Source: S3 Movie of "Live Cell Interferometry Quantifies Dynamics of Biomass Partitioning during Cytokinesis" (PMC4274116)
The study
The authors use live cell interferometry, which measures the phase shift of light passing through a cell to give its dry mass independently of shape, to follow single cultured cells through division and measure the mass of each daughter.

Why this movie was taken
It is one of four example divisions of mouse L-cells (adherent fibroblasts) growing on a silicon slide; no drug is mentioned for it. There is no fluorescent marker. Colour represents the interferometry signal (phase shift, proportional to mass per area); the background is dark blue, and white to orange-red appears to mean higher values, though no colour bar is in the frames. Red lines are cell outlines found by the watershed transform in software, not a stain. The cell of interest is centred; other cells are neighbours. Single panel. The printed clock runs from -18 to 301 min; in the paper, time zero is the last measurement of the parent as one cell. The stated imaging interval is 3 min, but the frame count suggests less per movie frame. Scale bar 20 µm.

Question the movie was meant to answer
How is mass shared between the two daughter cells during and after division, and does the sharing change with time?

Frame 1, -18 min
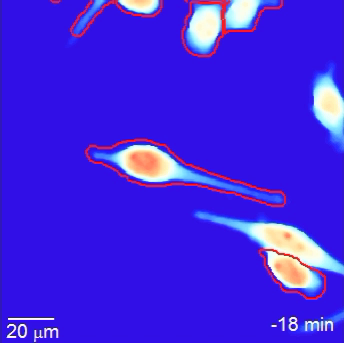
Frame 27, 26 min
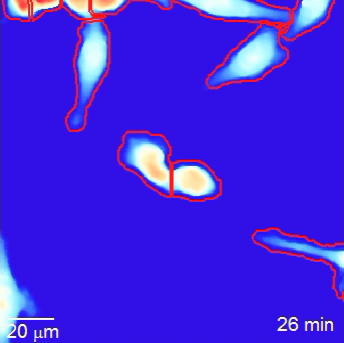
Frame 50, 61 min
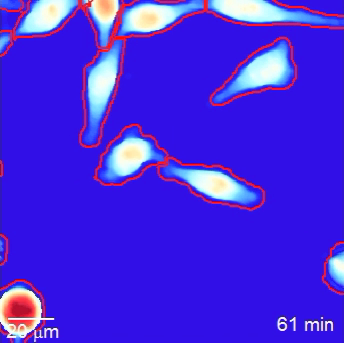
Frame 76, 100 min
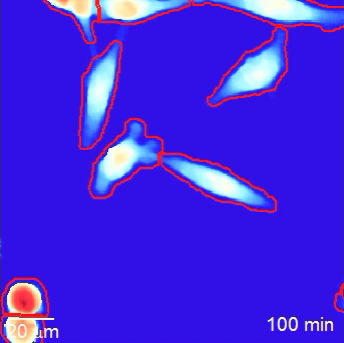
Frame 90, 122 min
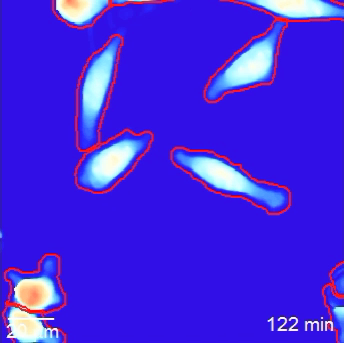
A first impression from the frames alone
The apparent mass balance reverses half an hour or more after the furrow formed, with almost no change in the pair's total. Frames: by my earlier summed-display readings, the thicker daughter drops from about 54-55% to 48-49% of the pair within about 12 min. She loses about 10% and her sister gains about 13%, while the total stays within about 2%. The share then holds near 48-49%. Knowledge: growth of about 3-5% per hour cannot move this much mass so fast, and a cytoplasmic bridge can stay open well after furrowing. Inference: cytoplasm may have been pressed through the open bridge, so that final partition is corrected after ingression. Alternatively, one daughter overlapped the other and then pulled free, or the thick touching cells carried a phase error. The earlier rise to 55% is less secure, so part of the reversal may be the end of an error rather than a transfer.

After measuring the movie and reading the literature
Late mass shift between sister cells, already published
In one dividing mouse cell, the heavier-looking daughter's share of the pair's measured mass falls from about 55% to 49% as the sisters pull apart; the source paper already plots this same event, and the movie cannot show whether material really crossed between them.

The question that matters biologically, whether cytoplasm crossed between the daughters, could not be tested: there is no raw phase, membrane marker or tracer. What can be tested is whether the displayed mass shifts, and it does, in 1 of 1 division here.

An adherent mouse fibroblast divides into two thick daughters that stay touching for most of an hour. Between about 41 and 55 min they stretch apart and the neck thins. I converted the display colours to approximate mass and summed each daughter. The left one carries 54.8 +/- 0.5% of the pair in frames 26-37 and 48.9 +/- 0.5% in frames 46-70. Within frames 37-46 she loses about 10%, her sister gains about 13%, and the total changes by less than 2%. All three ways of dividing the pair give the step, and moving the line 3.5 um into the left cell at frame 37 still leaves her above 52%.

The cause stays open. The share follows separation closely (r = -0.93), as expected from flow until the neck closes, but also from one cell lying over the other and pulling free. Several results count against a clean transfer. When the sisters touch again at about 100 min the share swings by about 2 points and back. Two of two intact neighbours rise by 8-11% in the same period. In S1 the printed share stays at 0.495-0.516, but my own watershed drifts by 3.6 points as the cells part. A near/far split of each cell does not decide. I put real redistribution at about 40%, overlap or misassignment at 37%, and phase or display error at 23%.

The reversal appears in 0 of the 3 other movies, which the authors chose as other classes: S1 stays even, S2 stays uneven, and S4 is flat from about 22 min.

The source paper already reports this event. Fig 2E,F is this pair: its traces run near 300 and 241 pg at about 35 min, cross near 50 min and then stay nearly equal. The caption and Results describe the change, and Fig 3A shows the class among 691 pairs while Fig 3B shows no average trend. The authors suggest mechanical or substrate causes and no dynamic regulation. Fig 2F also suggests that the earlier imbalance came partly with a dip in the pair's total, so some of it may be measurement loss.

The displayed shift is real and is one of the paper's own examples. The mechanism proposed by the first reader is neither shown nor excluded.

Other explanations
Overlap or wrong assignment at the contact (about 37%). For: timing with pulling apart (r = -0.93); the left cell bends against its sister in frames 28-39; the total stays constant; a smaller swing on re-contact; a 3.6-point watershed drift in S1. Against: a straight-line error would have to exceed 8 px at frame 37. True overlap was not tested and cannot be from projected mass.
Phase, unwrapping, baseline or display error (about 23%). For: thick cells need whole-wavelength corrections (Methods; that this pair crosses the range is inference); other cells collapse to blue at frames 12 and 78 (supplied frames); Fig 2F's pair total dips about 5% below the parent near 22 min, read by eye; 2 of 2 neighbours drift. Against: errors of opposite sign would have to cancel in frames 37-46; the neighbours both rise, while the left daughter falls.
Growth: excluded as sole cause, since the left cell loses 10%.

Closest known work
PMC4274116 (opened), the nearest: the same cell pair and the same shift, plotted and described. Nothing is left as new except my line-placement and neighbour checks.
Reed et al., its reference 10: cited there for redistribution between daughters before separation in H929 cells; not found in my search, not opened.
PMC8885824 (abstract only): daughter size difference grows during cytokinesis in a C. elegans neuroblast; opposite direction, programmed division.
PMC9928585 (abstract only): cortical branched actin sets daughter size in fly precursors; not dry mass.

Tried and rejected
Line placement of up to 8 px as sole cause: not enough at frame 37. Growth: wrong sign for the left cell. The near/far split: my first report said the loss lay on the far side; rechecking the rows of a check shows that this depends on which earlier frames are used, so I withdraw it. Repeated frames: none, every frame-to-frame difference exceeds 3 grey levels. Automatic tracking failed in S2 and was replaced by listing outlined cells. Masses before frame 22 were not recovered. In a check, rows before frame 28 and several from frame 52 were unusable.

